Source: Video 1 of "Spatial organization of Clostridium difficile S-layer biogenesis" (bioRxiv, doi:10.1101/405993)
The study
The authors use fluorescent labelling and microscopy to ask where the rod-shaped, anaerobic bacterium C. difficile secretes its main surface-layer protein, SlpA, and where new surface layer is assembled, relative to where the underlying peptidoglycan cell wall is made.

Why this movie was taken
It is the live-cell version of the cell wall labelling used in the study. Wild-type strain 630 cells were grown for at least 2 h with HADA, a blue fluorescent D-amino acid that is built into peptidoglycan, then washed and imaged without HADA (a chase), so wall made after the wash carries no label. Cells lay between a glass coverslip and a 1% agarose pad in a dish sealed under anaerobic conditions, at 37 °C. Widefield microscopy; top panel, HADA fluorescence (blue); bottom panel, phase contrast of the same field. 22 frames, about 3 min per frame; no clock is printed. Scale bar 3 µm.

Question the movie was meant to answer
How does the distribution of HADA-labelled cell wall change over time in living cells during the chase, and how does this relate to cell shape and growth?

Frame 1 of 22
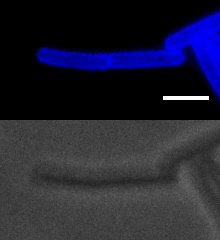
These *C. difficile* rods are held in shape by peptidoglycan, a crosslinked mesh that resists turgor and carries the SlpA surface layer outside it. To grow, a rod must cut old mesh and insert new material; to divide, it builds a septum across its middle, which later becomes two new poles. Transpeptidases are the likely route by which HADA enters the wall, exchanging it into the peptide stems. Because the label has been washed away, wall made from now on should be dark, so the old label acts as a map: even dilution would mean dispersed insertion along the sides, dark bands would mean zonal synthesis, and retained signal would mark inert wall, as is known for the poles of many rods.

At the start of the chase, the isolated rod is labelled all round, with HADA outlining both side walls and both poles and no clear dark gap, as expected after more than two hours of growth in the dye. A labelled cross-wall splits its roughly 9.5 µm length into nearly equal halves, so this is a cell late in division, or two daughters still joined; the septum was at least partly built before the wash. Its neighbours look brighter partly because they overlap.

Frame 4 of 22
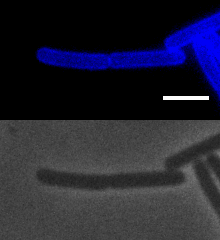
Growth is barely detectable over these roughly 9 minutes: the joined pair gains at most 0.1 µm on some 9.5 µm, close to the measurement limit. The cells may still be recovering from washing and mounting. So little extension would put little unlabelled peptidoglycan into the side walls, and HADA still outlines both daughters without a clear dark band. The slight overall dimming comes as the field is refocused just after the start and then stops, so it is poor evidence for dilution.

The division site shows the first local change. The cross-wall keeps its label, still about 1.5 times as bright as the cell interior and consistent with much of it predating the wash, while the outline beside it has weakened to roughly 70% of the side-wall level. This could mean the daughters are beginning to round their new poles as hydrolases split the edge of the shared septum, or that a little unlabelled wall has been added there. The now-focused phase image shows at most a shallow indentation, with the daughters still attached, so this remains tentative.

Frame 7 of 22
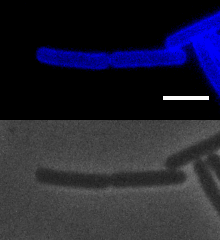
The daughters have begun to separate from the outside inward. The indentation at the division site, only hinted at earlier, is now a clear notch on both sides in phase contrast, narrowing the junction to about two-thirds of the rod's width, and the HADA outline there has dropped to about half its side-wall level. Hydrolases are probably cutting the peripheral septal peptidoglycan while turgor pushes each freed face outward into a new pole. In *C. difficile* the septal endopeptidase CwlA does this job: without it, many more daughters stay paired [PMC8262956]. The enzyme itself is not labelled here.

The centre of the cross-wall still holds label. It has faded, but it remains brighter than the cell interior and about level with the side walls, so the loss is at the rim while the middle of the septum persists. Some thinning or tilting of the old septum would explain the partial fading, as could hydrolysis; wall added after the wash would not by itself remove label already there.

Elongation stays slow, about 0.1 µm for the pair in 9 minutes. The side walls and old poles keep continuous label, with no dark band that would indicate zonal growth.

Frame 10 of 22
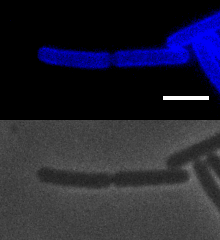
The daughters have split across most of the septum, and its bright label is gone. The cross-wall could still be followed for about another 3 minutes at most; the junction then became the dimmest place along the pair, and at about 27 min it is a HADA-poor zone roughly 0.5 µm wide that holds about half the side-wall signal. The image is again well focused and the side walls keep their label, so this is a real local change.

In phase contrast the waist has narrowed to about 55% of the rod's width, so the flat septal faces have rounded into two young poles. That change of shape could by itself remove most of the bright line, because a labelled plate seen edge-on spreads into two curved caps. Two ordinary labelled poles, each shaped like the outer old pole and set about 0.2 µm apart, would give a dip much like this one in both HADA and phase. Unlabelled wall made since the wash, or hydrolase trimming, may add to it, but neither is required. Near the long axis the young poles still almost touch.

The pair gains no more than 0.1 µm, with no dark band along the side walls.

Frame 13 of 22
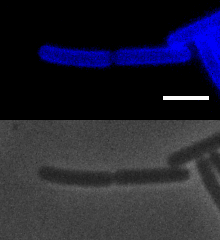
The daughters stay end to end and pole shaping has all but stopped. The HADA-poor zone between them persists at about 0.5 µm wide and half the side-wall signal, and the waist in phase contrast is unchanged within error. Its stability makes a passing focus artefact unlikely. No bright cross-wall returns, but wall made during the chase would be unlabelled anyway, so this cannot show whether synthesis continues here.

The pair shows no measurable elongation in this interval and has gained only about 2% (roughly 0.2 µm) since the chase began, far slower than well-fed *C. difficile*. That gain is less than half the width of the HADA-poor zone, so the zone cannot simply be a stretch of newly added wall; inward curvature of the young poles, or lost label, must account for part of it, and blur broadens it. The small gain also limits the side-wall reading: dispersed insertion this slow would dilute HADA too little to see, so continuous side-wall label argues against a large growth zone but cannot separate slow dispersed synthesis from inert wall.

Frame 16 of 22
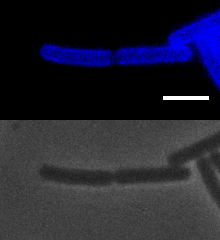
The pair has essentially paused: over these roughly 9 minutes its length stays near 9.7 µm, with no gain beyond measurement error, and the daughters remain end to end. The HADA-poor zone also holds at about 0.5 µm wide, and the waist between the young poles is no narrower. Visible pole shaping and overall elongation have therefore stopped together.

Side walls and old poles keep continuous label, with the same contrast between outline and interior as at the start. The absolute amount is less certain: the image is grainier while its displayed brightness has not fallen, which suggests that a weaker signal has been scaled up, so uniform bleaching, dilution or shedding could be hidden. In *Bacillus subtilis*, about half of the wall is turned over per generation [PMC10653849]; a cell that is barely growing would be expected to keep most of its label, so retention here says little about where the side wall would normally be renewed. The cause of the slowdown isn't visible. Limited nutrients on the pad, trace oxygen or stress from the short-wavelength light that excites HADA are all possible.

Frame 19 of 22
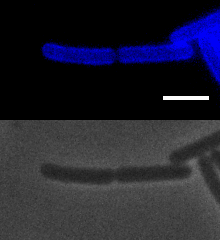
The pair stays arrested late in separation. Its length is still about 9.7 µm, and the daughters remain end to end, moving together with their neighbours as the field drifts. Nearly half an hour without measurable extension makes a brief pause less likely than a lasting slowdown.

The HADA-poor zone has not widened clearly, remaining about 0.5 µm, but it is a little darker than when it first formed: its signal has slipped from about half to just over 40% of the side-wall level. The waist in phase contrast has not narrowed with it, so there is no matching sign of further splitting. Continued hydrolysis of old wall or slow opening of the contact could darken it, but a weakening signal scaled up for display could exaggerate the contrast too. Dense material still nearly bridges the junction in phase contrast. A strip of uncut septum could explain that, but so could two separated poles pressed close together under agarose, at a distance this near the resolution limit. Hydrolases may have slowed along with synthesis, though neither is reported here. Side walls and old poles keep continuous label.

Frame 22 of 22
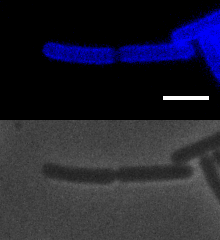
The pair ends the chase in the same state, with no detectable elongation (still about 9.7 µm) and the daughters still end to end. The HADA-poor zone remains about 0.5 µm wide, with faint label inside at roughly 40% of the side-wall level. Length has now been flat for more than half an hour.

Over about an hour, labelled peptidoglycan kept its pattern along the side walls and at the old poles, and the only clear loss of signal was within about half a micrometre of the division plane. The sequence was rim first, then the centre of the cross-wall, then a stable gap, which fits septum splitting and rounding of the young poles. Unlabelled wall may cover part of those poles, but two curved labelled poles lying close together would look much the same, so new synthesis there is not shown. With only about 2% total elongation, slow dispersed side-wall insertion would also have gone unseen.

Whether a strip of septum still joins the daughters is unresolved, since agarose could also hold separated cells together.

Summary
C. difficile* grows and divides by cutting old peptidoglycan and inserting new material. HADA marks wall made before the wash, so later wall should be dark. At 0 min, two joined daughters, together about 9.5 µm long, carried label around their side walls, old poles and shared cross-wall, which was the brightest structure of the pair. By about 9 min the outline beside the cross-wall had weakened. By 18 min the daughters were separating from the outside inward, probably as hydrolases cut the septum and turgor rounded the young poles: phase contrast showed a notch on both sides, and the rim had lost about half its label while the faded cross-wall was still visible. The cross-wall disappeared at about 21 min, and by 27 min a HADA-poor zone about 0.5 µm wide, at half the side-wall signal, lay between the daughters. From then to 63 min the pair held near 9.7 µm; the zone kept its width and darkened only slightly, to about 40%. The daughters stayed end to end, and whether a physical link remained is unresolved. Total elongation was only about 2%.

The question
The movie answers this partly. The pattern of labelled wall persisted along the sides and old poles, and the only clear local loss was at the division site. Frame 1 shows the labelled cross-wall, frame 7 its partial fading with loss at the rim, frame 8 its disappearance, and frames 10 to 22 the HADA-poor zone. Loss therefore accompanied septum splitting and pole shaping. Unlabelled wall may have been added there, but two curved, labelled poles about 0.2 µm apart would give much the same dip, so new synthesis is not established. No dark band appeared on the side walls, but the pair grew too little to exclude slow, dispersed insertion. The contrast between outline and interior did not change; displayed brightness also held steady while the image became grainier, so overall dilution or bleaching could be hidden by display scaling. Only one pair can be followed well.

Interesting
1. The HADA-poor zone is more than twice as wide as the pair's total length gain (about 0.5 against 0.2 µm). It is therefore not just inserted wall: inward curvature, lost label and blur must contribute. Confidence: high for the sizes, moderate for the interpretation. Adding a second-colour D-amino acid during the chase, with a membrane dye, would show whether any new wall lies there.

2. The septum lost label at its rim before its centre, then the bright line vanished within about 3 minutes. An edge-on labelled plate spreading into two curved poles may explain this; hydrolysis could add to it. *C. difficile* uses the septal endopeptidase CwlA for daughter separation [PMC8262956]. Confidence: high for the order, low for the cause. Super-resolution imaging of pulse-labelled septa in wild-type and *cwlA* cells could test this.

3. Elongation and narrowing of the waist stopped together, with the daughters unseparated, although the HADA-poor zone darkened slightly afterwards. Synthesis and separation may depend on shared regulation, or stress may have stopped both. Confidence: fairly high for the stall in this pair, low for coupling or for the late darkening being biological. Comparing unexposed fields, richer pads and stricter oxygen exclusion would test stress; blocking septal synthesis in growing cells would test coupling.

